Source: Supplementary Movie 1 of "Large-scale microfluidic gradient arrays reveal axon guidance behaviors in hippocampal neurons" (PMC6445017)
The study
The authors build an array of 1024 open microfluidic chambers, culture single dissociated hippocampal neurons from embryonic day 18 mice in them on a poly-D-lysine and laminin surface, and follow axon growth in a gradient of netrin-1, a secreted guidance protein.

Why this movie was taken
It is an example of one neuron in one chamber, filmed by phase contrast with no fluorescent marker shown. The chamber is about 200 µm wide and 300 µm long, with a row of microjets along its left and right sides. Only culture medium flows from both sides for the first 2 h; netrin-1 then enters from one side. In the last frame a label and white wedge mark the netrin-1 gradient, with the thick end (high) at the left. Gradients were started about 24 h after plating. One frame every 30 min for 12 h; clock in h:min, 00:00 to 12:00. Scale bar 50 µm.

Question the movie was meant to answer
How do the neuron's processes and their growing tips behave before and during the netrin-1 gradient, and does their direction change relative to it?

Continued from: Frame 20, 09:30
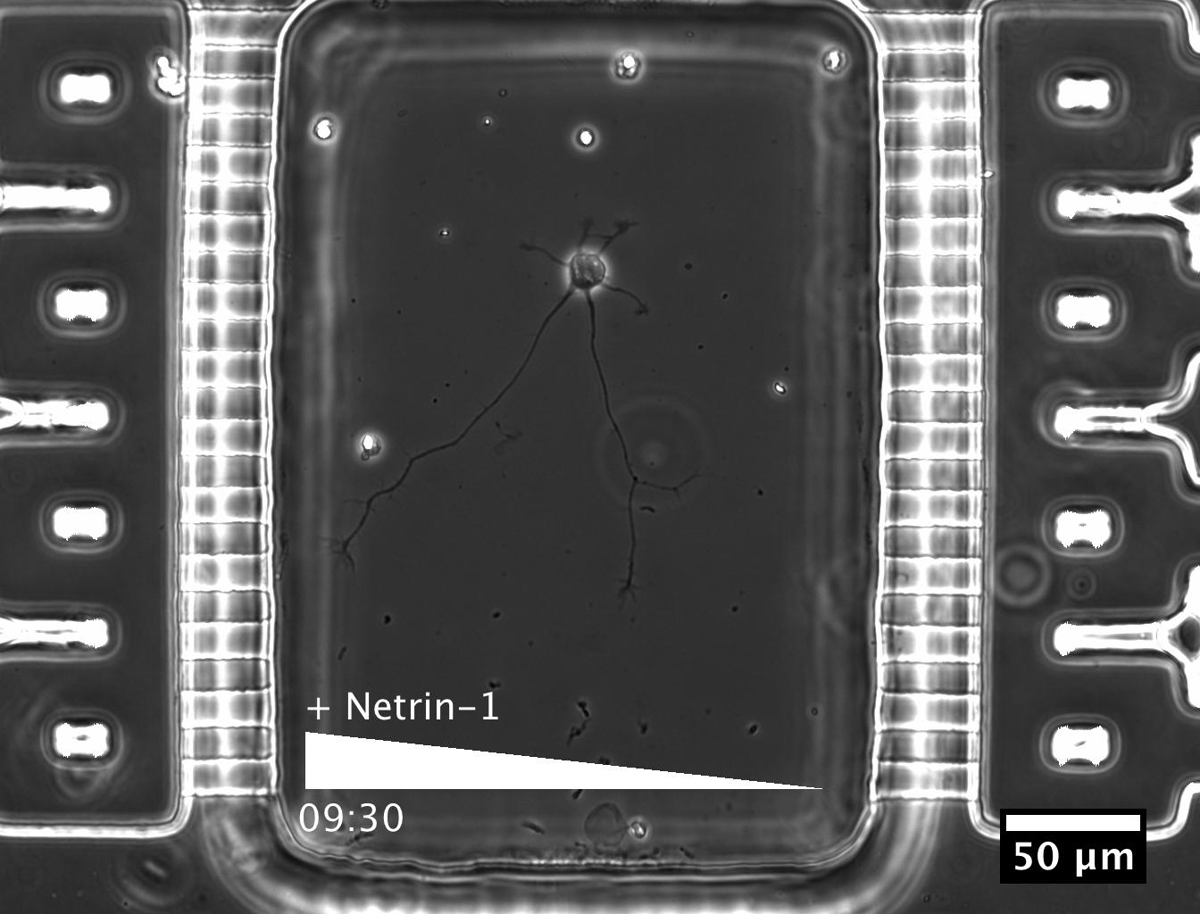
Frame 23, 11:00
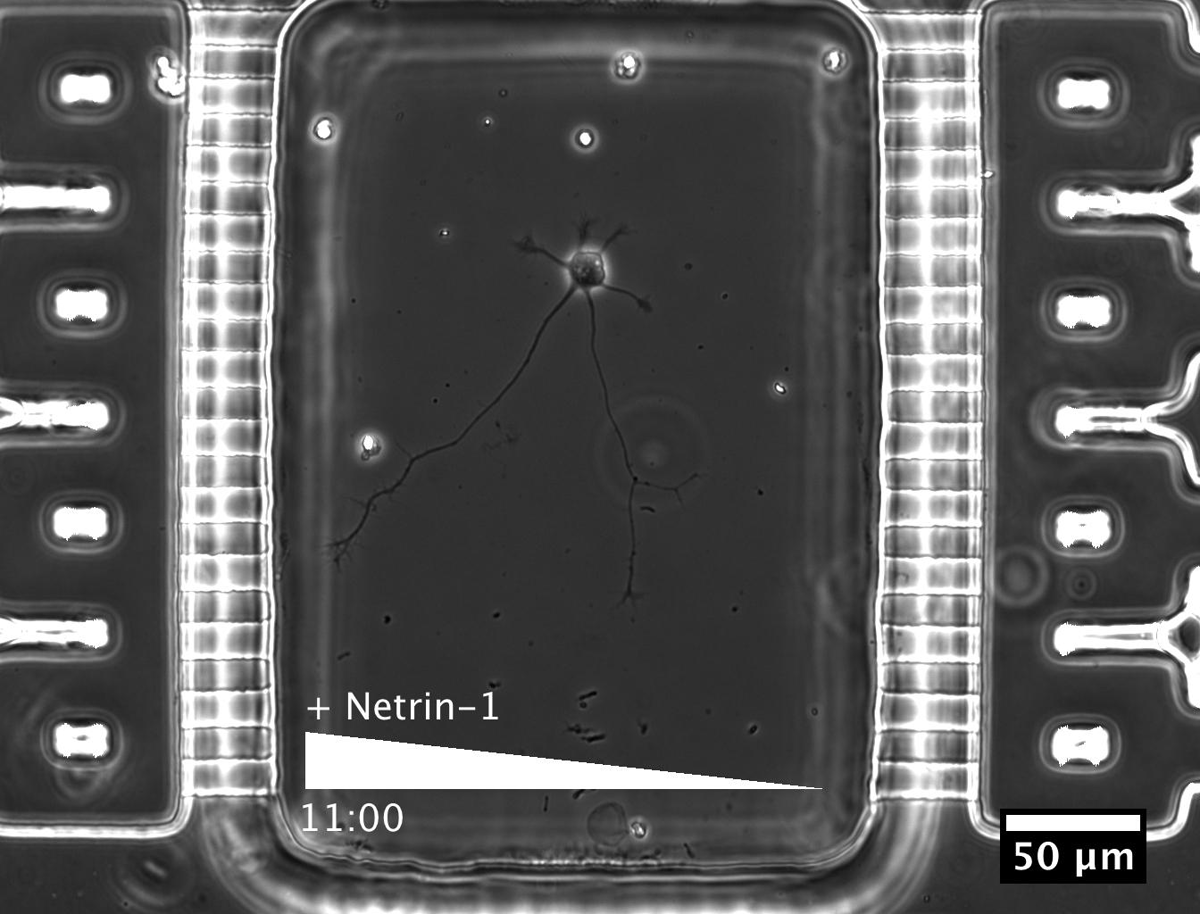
The neuron has shifted from extending its long processes to holding and re-exploring with them, while its short neurites become more active. The lower-left tip is becoming a fork: by 10:30 one prong of about 13 µm points almost straight left toward high netrin-1 and a second continues left and down, and at 11:00 both remain, the lower one ending in a small splayed cone. The process makes almost no net gain. Attraction could favour the left prong, but this process made a similar bend at 02:00 before netrin-1 could have acted, and the prong also lies along the wall margin. The fine side protrusion farther back remains without clearly becoming a branch.

At 10:30 the lower-left shaft is thick from the soma to a tuft of protrusions midway along it, gone by 11:00, probably an actin wave that brings no clear advance. The parent shaft of the forked process also swells near the soma at 10:30.

The sister-branch contest quiets. The rightward branch stays thin and nearly unchanged. The downward branch gains about 6 µm into a broad cone by 10:00, narrows and gives most of it back by 10:30, then re-splays by 11:00.

The upper-left and lower right-hand neurites are both thin at 10:30, during the wave, and both carry broad tips at 11:00, so the alternation is not strictly one at a time.

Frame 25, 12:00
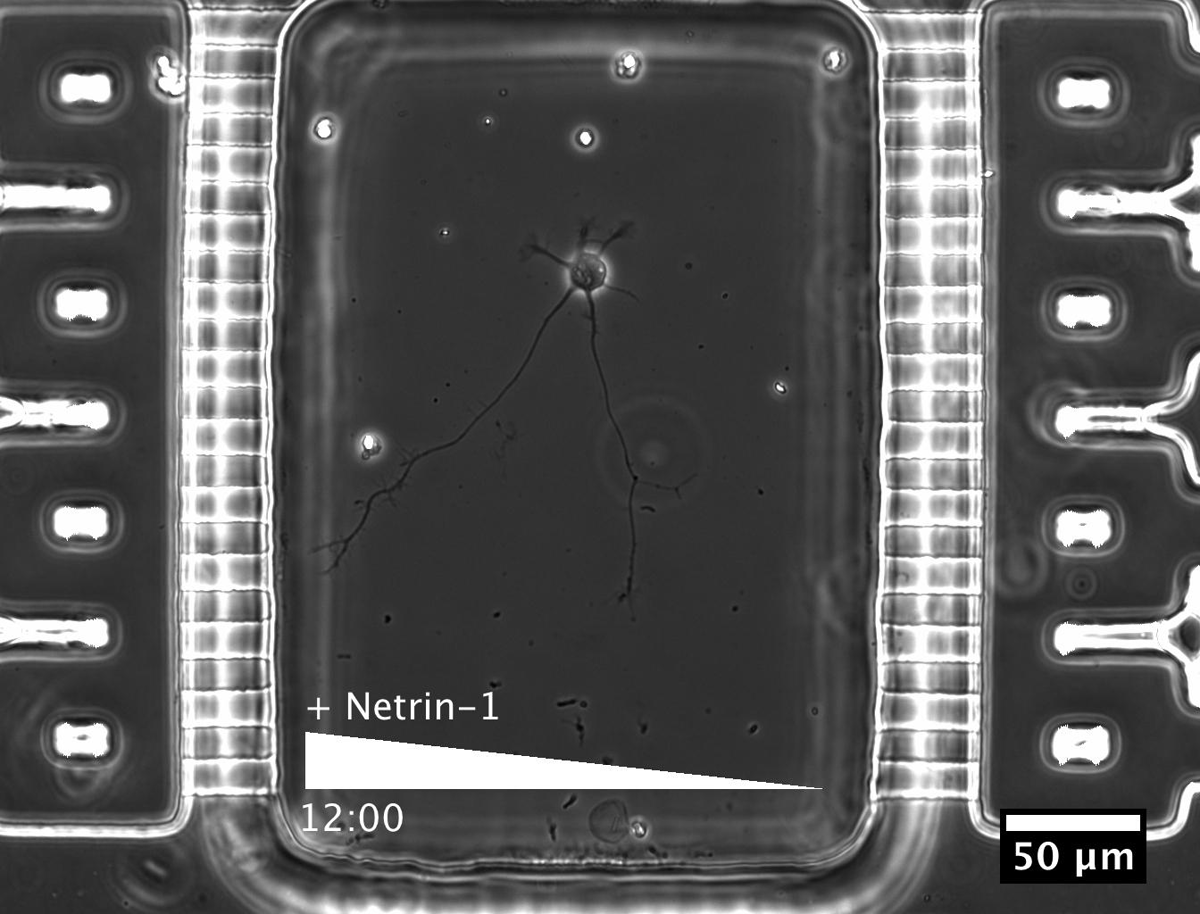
The neuron ends with a forked tip near the netrin-1 source, still without committing to a turn. Both lower-left prongs persist, but their balance changes: at 11:30 the downward one is thick and dense while the left one is only a thin filament, and by 12:00 the left prong has thickened along about 14 µm toward high netrin-1 and the downward one has slimmed. This prong has now been present since 10:30, so it is more than a passing filopodium. Attraction could favour it, but a forked growth cone is also normal exploration, the side wall may deflect it, and recording stops before either prong is consolidated.

The downward branch makes little net progress. Its tip narrows at 11:30, then carries a dense patch on its left side with a thin filopodium ahead. The parent shaft also thickens near the soma with small side protrusions, perhaps a new actin wave. The rightward branch thins slightly, the lower right-hand neurite loses its broad tip, and the upper-left one loses and regains its own.

The lower-left process now spans about 140 µm against about 120 µm for the downward branch, so my initial axon call is doubtful. It lengthened toward the source, but it began doing so before netrin-1.

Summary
This embryonic hippocampal neuron shares growth material among its processes, and their growth cones explore, advance and retract. In medium alone (00:00–02:00), the unbranched lower-left process gained roughly 19 µm and bent left after a patch of protrusions midway along its shaft disappeared, probably an actin wave reaching the tip; meanwhile the upper-right neurite collapsed from about 30 to 10 µm. With netrin-1 entering from the left after 02:00, the lower-left process grew on in bursts to about 130 µm by 06:30, then nearly stopped as it reached the margin of the chamber's side wall. It ended near 140 µm, with side protrusions and a forked tip whose left prong had persisted since 10:30. The other long process, initially the presumed axon, carried two competing branches. The downward branch surged by 05:30 as the rightward one collapsed, the balance reversed by 07:30, and it partly swung back by 09:30. At 12:00 the rightward branch remained much shorter than at the start. Short neurites lost and regained their broad tips. With two long processes of similar length, the neuron's axon identity stayed unsettled.

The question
The movie answers this partly. It shows tip behaviour clearly: growth cones pause, splay, retract and regrow before and during the gradient. The authors present this cell as turning toward netrin-1, and the lower-left process does end nearer the source. But its clearest leftward turn came by 02:00, before netrin-1 could have acted. The line from soma to tip lay about 35° from straight down toward the source side at 00:00, 42° at 02:00 and 40–44° at 12:00, depending on the prong, so little further turning followed. The tip moved about 14 µm left and 5 µm down before netrin-1, then about 40 µm in each direction by 12:00. Its growth rate, about 10 µm per hour, barely changed through 06:30. Late up-gradient behaviour is suggestive: the cone pointed left at 09:00, and a left prong lasted from 10:30 and thickened by 12:00. The side wall confounds both this and the stall. The down-gradient branch shortened overall, but regrew at 07:30. One neuron without a medium-only control cannot separate weak attraction from exploration.

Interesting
First, the sister branches exchanged length, most clearly at 05:30 and 07:30. They may share a limited supply of tubulin, membrane or motor-driven cargo; in a growth model, tubulin competition alone makes one branch retract as its neighbour grows (PMC3911915). I am fairly sure of the opposite changes, less of the cause. Imaging labelled microtubules and vesicles at the fork, then severing one branch, would test it.

Second, shaft thickenings with tufts of protrusions look like actin waves, but their link to growth is inconsistent. Lower-left tip growth followed those at 01:30 and 04:00; little followed those at 07:00 and 10:30, and the downward branch slipped back after the 01:00 thickening of its parent shaft. Other work is also divided: waves coincide with most outgrowth in one study (PMC4805541) and give no net gain in another (PMC5741660). Waves from the soma may also retract other neurites before entering one (PMC13538037), which would fit the thin short neurites at 10:30. My confidence is low, because 30-min sampling misses their travel. LifeAct imaging every minute, with local actin inhibition in the shaft, would test this.

Third, the lower-left process came to rival the forked one. Polarity may still have been open, or netrin-1 may have favoured the high-side process; its early growth before netrin-1 supports the first. My confidence is low. Live axon-initial-segment or kinesin-1 motor reporters, with reversed and medium-only gradients and DCC blockade, could distinguish these.

